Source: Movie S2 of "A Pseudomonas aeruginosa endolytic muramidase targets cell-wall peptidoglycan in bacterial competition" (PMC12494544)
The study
The authors examine PseM, the product of P. aeruginosa gene PA0989, first annotated as a hypothetical protein of unknown function with an N-terminal signal peptide. They ask where it goes, how it is secreted, and what it does to bacteria that make it or meet it.

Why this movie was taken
To watch the morphology of single bacteria while they make PseM. The cells are E. coli BL21(DE3) pLysS carrying the plasmid pET28a-pseM, which makes PseM when the inducer IPTG is present. They were grown in liquid to an absorbance of 1.0 at 600 nm, then placed on a pad containing 1 mM IPTG. A companion movie, not shown here, films cells with an empty vector. Single panel, greyscale, no fluorescent marker; taken on a Nikon Ti2-E inverted microscope with an oil-immersion phase-contrast (Ph3) objective. One image every 30 s for 30 min; the yellow clock reads 0 to 1800 sec. Played at 10 frames per second. Temperature is given as 37 °C in one place and room temperature in another. No scale bar is visible in the frames supplied.

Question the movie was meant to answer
What, if anything, happens to the appearance and number of E. coli cells over 30 min with the inducer for PseM?

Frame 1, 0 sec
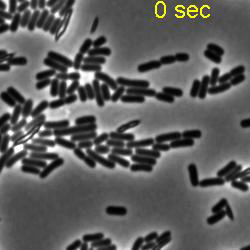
The system is a population of E. coli rods, each a turgid, dense cytoplasm held by an inner membrane, a peptidoglycan wall and an outer membrane. In BL21(DE3), IPTG releases the chromosomal T7 RNA polymerase gene from LacI repression, and the polymerase then transcribes pseM from the plasmid. pLysS supplies a little T7 lysozyme, which restrains leaky expression; it can also cut peptidoglycan, but normally stays in the cytoplasm, away from the wall. PseM's signal peptide might send it to the inner membrane and periplasm, so the experiment asks whether making it harms the envelope, growth or survival.

Most cells are still intact: they are smooth, round-ended rods, dark in phase contrast because their cytoplasm is protein-dense. Several are constricted at midcell or lie end to end, consistent with recent division. The greyer rods inside packed groups may owe some of their paleness to neighbours' halos, so shade alone is weak evidence of lost contents there.

A few cells are already abnormal: narrow, pointed, with pale interiors inside a dark outline, probably emptied envelopes. They predate the clock, and could reflect leaky expression, handling or early induction on the pad. They set the baseline for any later change.

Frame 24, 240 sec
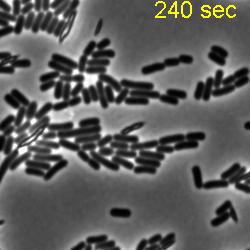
The cells hold steady over these four minutes. The whole field shifts together, but every rod that stays in view keeps its outline and density. I see no new emptied cell, no lysis and no completed division, and the abnormal envelopes remain as they were, neither refilling nor breaking up.

Growth is also undetectable. The isolated rod and the three-cell chain keep the same length, whereas E. coli doubling every 20 to 30 minutes would elongate by roughly 10 to 15% in this time. That points to slow or stalled growth, but the cause is open: a cooler stage, little nutrient in the pad, adjustment after dense culture, or an early effect of PseM or the expression burden.

The intact envelopes do not yet argue against toxicity. IPTG must enter, T7 polymerase must be made and overcome the lysozyme's inhibition, and PseM must then accumulate, so little may be present yet, depending on how long the cells sat on the pad before the clock began.

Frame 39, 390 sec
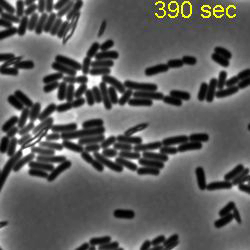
The population is still in stasis: the cells keep their envelopes and contents but do not grow. Every rod I can follow stays as dense as before, so none has visibly lost its cytoplasm, and the emptied envelopes are unchanged. The pale, pointed one coming into view at the edge was carried in by the drift of the whole field; it is not a new casualty. The same drift is revealing a long, dense filament leading out of the large cluster, probably a cell that grew without dividing before the clock began.

The growth stall is now firmer. The isolated rod and the three-cell chain have lengthened by at most about 1% in 390 s, when a 20 to 30 minute doubling would add about 16 to 25%, and the chain's constrictions look no deeper. In the companion empty-vector movie the cells do not visibly grow over the same time either. PseM is therefore not needed to explain the stall; conditions on the pad, the dense starting culture or the inducer are enough.

If little biosynthesis is running, PseM may also be building up slowly. And if it disturbs wall synthesis, non-growing cells could hide the damage, since that kind of injury is generally most lethal during growth.

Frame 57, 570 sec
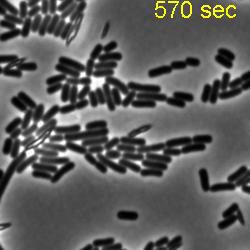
The population remains in stasis: over these three minutes the rods neither grow nor lose their contents. The isolated rod and the three-cell chain keep their lengths, although a 20 to 30 minute doubling would have added roughly 25 to 40% since the clock began. The chain's constrictions have not deepened, no cell has separated, and the older emptied envelopes persist without any new ones I can identify.

The steady darkness of the intact rods says that they retain most of their protein and other dry mass, and their cytoplasm shows no visible retraction from the poles. Large envelope ruptures and marked plasmolysis are therefore unlikely so far. Subtler injury is not excluded: phase contrast would probably miss a loss of membrane potential or a small ion leak, so a cell could be de-energised yet look intact. Whether PseM is doing that, or has even accumulated yet, cannot be read from these frames.

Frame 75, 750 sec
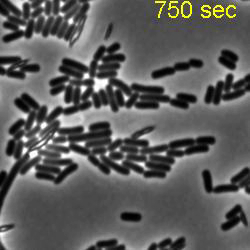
The population is still in stasis, with no growth, division or new lysis that I can identify. The isolated rod and the three-cell chain keep their lengths at 750 s, when a 20 to 30 minute doubling would have added about 33 to 54%. The intact rods remain dense, and the whole field simply drifts together.

The strain makes this stability informative. T7 lysozyme from pLysS is held off the wall by the inner membrane; in other work, disrupting that membrane in pLysS cells lets the enzyme reach the peptidoglycan and lyse them quickly. Intact rods therefore suggest that few, if any, inner membranes have opened enough to pass a protein of about 17 kDa. Smaller, ion-sized leaks remain possible.

The old emptied envelopes also keep their shape, probably because enough of the cross-linked wall survives to hold them together. Whether PseM has accumulated still cannot be read here.

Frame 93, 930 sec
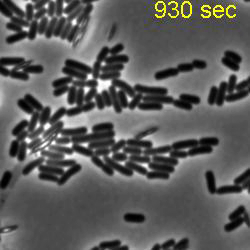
The stasis breaks for one cell: the long filament leading out of the large cluster lyses. It was smooth and dense through 810 sec, but by 840 sec its entire visible length is a pale band, so its cytoplasm escaped within about 30 s. That abrupt loss points to envelope rupture rather than slow leakage. Because no dense segment survives, the filament was probably one undivided compartment, able to empty through a single breach. By 930 sec only a faint, speckled trace remains, without the crisp outline of the older emptied envelopes. Its wall may have failed more extensively, perhaps as T7 lysozyme reached it through a broken inner membrane.

The dense rod alongside stays intact, and the isolated rod and three-cell chain still have not lengthened. Lysis is therefore not general, nor has it visibly spread to neighbours. PseM could have caused it, but the filament's division was probably already impaired, which may have made it unusually fragile.

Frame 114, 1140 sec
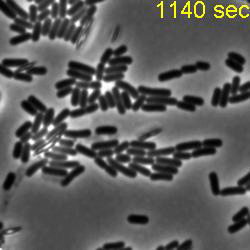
Lysis is now recurring: two more cells in the large cluster rupture, and each is lost too abruptly for a slow leak. The long rod sandwiched in the cluster's upper edge is dense at 930 sec but gone by 960 sec, leaving a pale gap and little visible envelope. It had paled very slightly over the preceding minute or two, which might be a small leak before the rupture. It was about twice the length of the isolated rod, and its simultaneous loss suggests one undivided cell, though a closely attached pair is possible. Between 1110 and 1140 sec an ordinary-length rod on the cluster's lower edge fades to a faint smear. That weakens my suggestion that filament fragility explains the deaths.

Three losses after a long quiet period fit slow PseM accumulation reaching a damaging level in different cells at different times, with T7 lysozyme perhaps completing wall destruction. In the companion empty-vector movie no cell lyses over this time, so the inducer, the pad and pLysS alone do not explain the losses; the burden of making and exporting a protein remains an alternative. Direct neighbours stay dense, so released contents are not visibly killing them, while the isolated rod and chain still have not lengthened.

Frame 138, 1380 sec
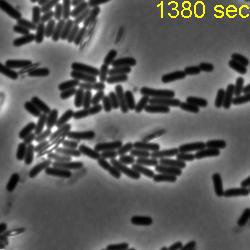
Lysis is accelerating: at least seven cells rupture in these 240 s, against three in the first 1140 s. Each stays dense until it empties within one or two images. One of the lower-right pair goes by 1170 sec, then by 1200 sec the curved rod bridging the upper cluster and a rod under the large cluster. The upper cluster's tip cell follows by 1260 sec, and by 1290 sec a rod in the small left group and the rod left standing between the clusters. By 1320 sec one of two parallel rods at the edge of the packed upper-left group pales, and it is gone by 1350.

The rod between the clusters lay against the long rod until that cell lysed by 960 sec, then stayed dense for about 300 s. Its death therefore does not show killing without contact, but a dying neighbour did not kill it quickly. It leaves a broad, rounded haze still visible 90 s later. Free protein should disperse within seconds, so the haze is probably membrane, nucleoid or a swollen, wall-poor ghost. Loss of rod shape fits peptidoglycan destruction, plausibly by T7 lysozyme after inner-membrane damage.

The rising rate suits progressive PseM accumulation with cell-to-cell differences in expression. The companion empty-vector cells show no lysis by this time, which argues against pad stress. Most cells, including the isolated rod and the chain, remain dense and have not lengthened.

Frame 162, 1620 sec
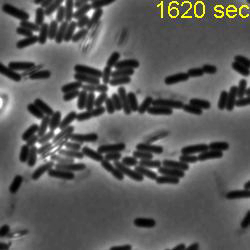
Lysis continues cell by cell, but the rate is no longer rising: at least seven cells empty in these 240 s, about the same as in the previous 240. "Accelerating" now looks better described as a sustained rate. In the packed upper-left group the end rod of the lower row is lost by 1440 sec, and its neighbour pivots into the space; a second rod there is gone by 1530, and a third probably by 1620. The upright rod of the L-shaped pair is dense at 1440 sec, barely paler than before, and a faint streak by 1470. Two rods in the large cluster go together between 1560 and 1590.

The top rod of the upper cluster's right-hand stack fails in two visible steps: at 1590 sec it has paled but is still rod-shaped, and by 1620 only fragments remain. In that cell the contents escaped before the envelope fell apart, the order expected if the inner membrane opens first and the wall is destroyed afterwards.

The two large-cluster cells die with intact rods between them, and each victim's touching neighbours mostly survive, so cells probably fail on their own schedules, perhaps set by PseM expression. The haze between the clusters persists over 300 s after lysis, favouring a trapped membrane, wall or nucleoid remnant over free protein.

Most cells stay dense. The isolated rod and chain still have not lengthened, so no new growth offsets the losses.

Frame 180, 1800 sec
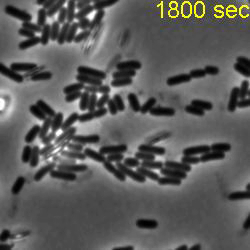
Lysis continues to the end, with at least five more losses in 180 s, so the death rate is sustained. By 1710 sec a rod in the upper cluster's lower row, the outer rod of the right-hand group and a packed rod at the large cluster's outer edge have emptied. The long rod beyond the lower row follows by 1740. Between 1770 and 1800 the two-part upright column atop the upper cluster goes, leaving a faint streak. Both parts vanish within one interval, so they may be a dividing cell whose halves still shared cytoplasm, although coincident lysis of two cells is possible.

Most of the victims' direct neighbours stay dense, supporting death set within each cell. The long rod, though, had lain against the stack rod that ruptured about 150 s before it, so some local influence is not excluded.

Over 30 min intact-cell numbers fall: across the area seen throughout, the extent of dense cells drops by roughly 18% from its level before the first lysis. The isolated rod and chain lengthen by no more than about 4%, whereas a 20 to 30 minute doubling would at least have doubled them. The companion empty-vector cells also fail to grow, but none lyses. Lysis therefore goes with the PseM plasmid, while the growth stall does not depend on it. Delayed, scattered rupture fits accumulating PseM damaging the inner membrane and T7 lysozyme finishing the wall, but neither step is seen directly.

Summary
These E. coli rods stay intact while the inner membrane holds in a dense cytoplasm and the peptidoglycan wall resists turgor. IPTG should drive T7 polymerase and then PseM synthesis, but neither is visible here. The population starts with a few already emptied envelopes, then stays static to 810 s: the followed rods neither lengthen nor divide, and no new loss was found.

A long filament empties by 840 s, the long rod in the large cluster by 960 s and another rod by 1140 s. At least seven more go by 1380 s, seven by 1620 s and five by 1800 s, a minimum of 22. Deaths thus start late, climb, and then hold a steady rate. Nearly all these cells stay dense and then lose their contents within one or two images, which indicates rupture rather than slow leakage. Most cells still look intact at the end.

PseM may be damaging the inner membrane, letting T7 lysozyme reach the wall. That sequence is inferred, though one rod does pale while still rod-shaped before it breaks up.

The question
Individual cells lose their dense cytoplasm and rod outline, leaving faint ghosts, so the number of intact cells falls. The frames at 0 and 390 s show the stable period. At 930 s the filament is a faint trace, at 1380 s several rods are missing from the clusters, and at 1800 s gaps have opened in both large groups. The isolated rod and three-cell chain, dense in all five frames, lengthen by no more than about 4%, so growth does not offset the losses.

The movie answers clearly what happens to appearance and which way the number goes. In the area seen throughout, the extent of dense cells falls by roughly 18% after the first lysis, but drift across the field's edges prevents an exact count. The companion empty-vector movie, with the same strain and inducer, shows no lysis in 30 min and no growth either. Lysis is therefore tied to the PseM plasmid, whereas the growth stall is not. That comparison rests on one field each, and an empty vector does not reproduce the burden of making and exporting a protein.

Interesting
1. Growth was stalled from the first frame, long before lysis, and is equally stalled with empty vector. I am confident that PseM is not required for the stall, but not of its cause: pad conditions, a cool stage, the dense culture or the inducer. Growth with and without IPTG, at a measured temperature, would separate these. It also means these cells rupture without measurable growth.

2. New ghosts look fainter and less sharply outlined than the emptied envelopes present at 0 s. Wall destruction by T7 lysozyme could explain this; I am moderately sure of the difference, since focus softens the older envelopes too, and unsure of the cause. The empty-vector cells carry pLysS too and stay whole, so the lysozyme alone is not enough. Expressing PseM without pLysS, with membrane-permeability and wall dyes, would test it.

3. Cells die at very different times, usually beside intact neighbours, which probably reflects variable PseM levels. I am confident of the scatter, less so of the explanation. Two touching pairs died about 330 s and 150 s apart, so local influence is not excluded. A functional fluorescent PseM fusion, plus mixing in marked non-producers, would separate internal from neighbour-driven killing.

